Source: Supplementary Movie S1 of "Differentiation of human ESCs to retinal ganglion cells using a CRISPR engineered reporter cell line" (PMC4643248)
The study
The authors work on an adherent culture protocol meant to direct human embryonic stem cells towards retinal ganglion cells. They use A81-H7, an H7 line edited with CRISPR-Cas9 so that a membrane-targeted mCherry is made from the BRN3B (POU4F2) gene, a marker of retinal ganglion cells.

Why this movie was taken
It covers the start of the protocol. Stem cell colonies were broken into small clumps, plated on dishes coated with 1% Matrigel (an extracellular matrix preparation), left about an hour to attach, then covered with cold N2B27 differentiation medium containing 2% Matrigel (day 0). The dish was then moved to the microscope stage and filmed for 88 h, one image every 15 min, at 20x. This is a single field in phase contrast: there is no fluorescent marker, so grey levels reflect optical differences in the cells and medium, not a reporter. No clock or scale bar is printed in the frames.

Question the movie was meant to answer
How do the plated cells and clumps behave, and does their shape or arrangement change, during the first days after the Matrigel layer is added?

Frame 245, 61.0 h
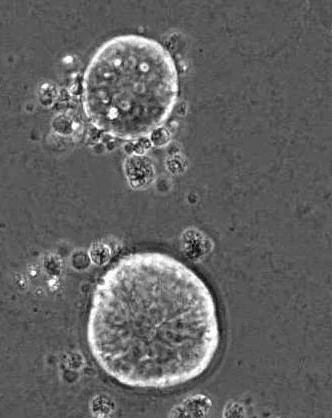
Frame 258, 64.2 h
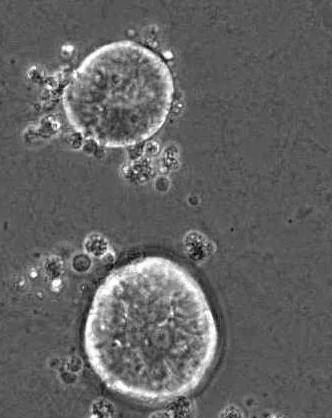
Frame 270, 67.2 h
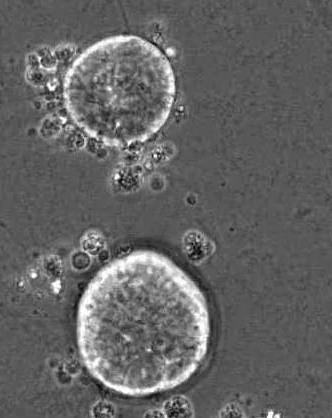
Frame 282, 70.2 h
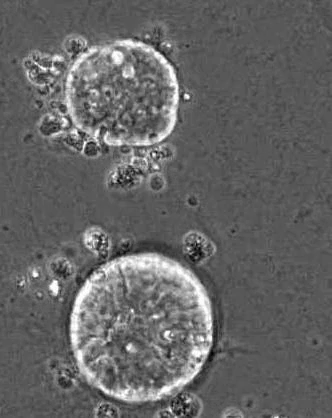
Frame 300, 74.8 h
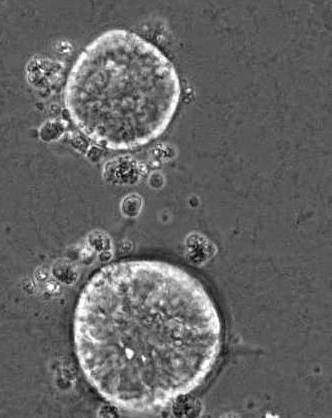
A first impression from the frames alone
Radial order may appear at a threshold island size rather than at a set time. Seen: the lower island becomes clearly streaked from about 56-61 h, whereas the smaller upper island shows clear radial lines and a branched slit only at about 84-85 h. By rough measurement on the contact sheets, the upper island at 85.2 h has almost the same diameters as the lower one at 60.2 h. Both islands share a dish, medium and clock, so a delay that disappears when plotted against size is notable. Inference: cell number, packing or thickness may gate radial organisation. The sample is two islands. The hazy pale centre of the upper island at 64-68 h could be an earlier, weaker sign that would undermine the match.

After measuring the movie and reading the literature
Spoke pattern appears later in smaller cell island
In one dish, the larger of two stem-cell islands looked clearly spoke-like about a day before the smaller one, which caught up at a similar width; two islands in one focal plane cannot show that size is the trigger.

Two stem-cell islands share the field, one large and one small. The claim is that radial order starts at a given island size rather than a given time. It needs many islands, cell counts or height, and a polarity marker. None exists in this film, so the causal part cannot be tested; what follows concerns 2 islands.

I traced both outlines and scored how far fine interior lines point to the island's centre. On this score the contrast is real. The lower island rises from none at 48-52 h to clear at 60-64 h. The upper reaches that level only at 84-88 h. With a strict cut-off the onsets are 58.5 h at 132 pixels and 82.75 h at 127 pixels. Above those widths, 95 of 112 lower and 17 of 24 upper frames score high, against 17 of 49 and 36 of 137 below them. Single frames agree by eye; small shuffled scoring agrees weakly.

Several measurements go the other way. The upper island shows weak order near 55-65 h, at 95-108 pixels; a looser cut-off puts its start slightly before the lower's. If the radial centre may shift, its delayed onset disappears, although that score is biased upwards. A structure-tensor score gave no shared width. Agreement at equal width is better than at equal time but still leaves a residual. One step in width fits about as well as one step in time plus a fixed island difference, 0.327 against 0.322. Part of the upper island's late rise comes from its outgrowing corner: without that quadrant 0.091 becomes 0.068.

Equal width is not shown to be equal shape: the lower has a broad bright halo at its onset, the upper a thin dimming one. Frame-to-frame focus wobble is not the cause, but one plane can miss order above or below it. In related Matrigel cultures human clumps have an apical lumen within 24 h and inward tight-junction protein at 12-24 h, so these streaks may be late.

The paper reports columnar neuroepithelium and shows day-2 and day-3 islands without relating timing to size. Nearest known is a cell-number gate of about ten cells for lumens in an epiblast model, with 12-13 cells in mouse rosettes.

Verdict: a visible delay in one small island, a width match that may be chance, and an untested cause. Many islands of graded size, imaged in depth with ZO-1 or PODXL, would decide it.

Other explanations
1. Size or cell-number threshold (first reader): about 15%. For: strong onset at 132 and 127 px (2 of 2 islands); a single diameter step fits far better than a single time step (0.327 v 0.214). Against: almost tied with time plus island identity (0.322); early weak order at 97 px; no onset under a free centre; residual at equal diameter. Both islands grow, so any later onset falls at some larger diameter; the match could be coincidence in the last 5 h.
2. Island-specific difference unrelated to size: about 15%. For: time plus island fits nearly as well; more cell debris around the upper island. Against: none decisive.
3. Stretch from the upper island's outgrowing lower-left corner: about 10% as main cause. For: outgrowth near frames 321-329 coincides with the rise; removing that quadrant lowers 0.091 to 0.068. Against: 0.068 is still above earlier values; lines at frame 336 meet centrally.
4. Common clock for strong order: unlikely (-0.032, interval excludes 0); not excluded for weak or off-centre order.

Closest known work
Nearest: PMC12238380 (opened, passages): controlled starting cell numbers; epiblast-model lumens form at a rosette stage of about 10 cells, and starting number sets lumen number. Same idea of cell-number gating; differs in being a mouse-cell model with true lumen markers, at far smaller size.
PMC3554725 (opened): human ES clumps of 50-100 um in Matrigel and N2B27 have an apical lumen within 24 h; embedded, not overlaid. Suggests phase streaks need not mark polarity onset.
PMC10587494 (opened): TJP1 at the inner border from 12-24 h; says it is unclear whether neuroepithelial onset is synchronous between clumps.
PMC3991392 (opened): earliest mouse epiblast rosettes have 12-13 cells; ES balls in Matrigel become wedge-shaped at 24-36 h.
PMC6205811 (opened): micropattern size governs single-rosette frequency; emergence appears to depend on Pax6 and local density.
PMC7593581 (opened): rosettes on patterns of different area. PMC11234337 (opened): gel stiffness changes lumen incidence. The Boucherie protocol paper was not found.
Left as new: only a two-island hint that strong streaking follows width in an overlay culture.

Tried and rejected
First line-filter run printed nothing; rerun cropped. Even frames alone made the size match look near exact (rms 0.019 v 0.051 by time); all frames weakened it (0.024 v 0.042) and are used. Structure tensor near the rim is halo-dominated. Frames before the 46 h refocus were not used for onset. Scale artefact tested by resizing: partial only. Shared focus wobble tested: not supported; slow focus change or height could not be tested. Corner stretch tested by removing a quadrant: partial contribution. A third island is visible in frame 186 only. The tile scorer had already seen the movie.

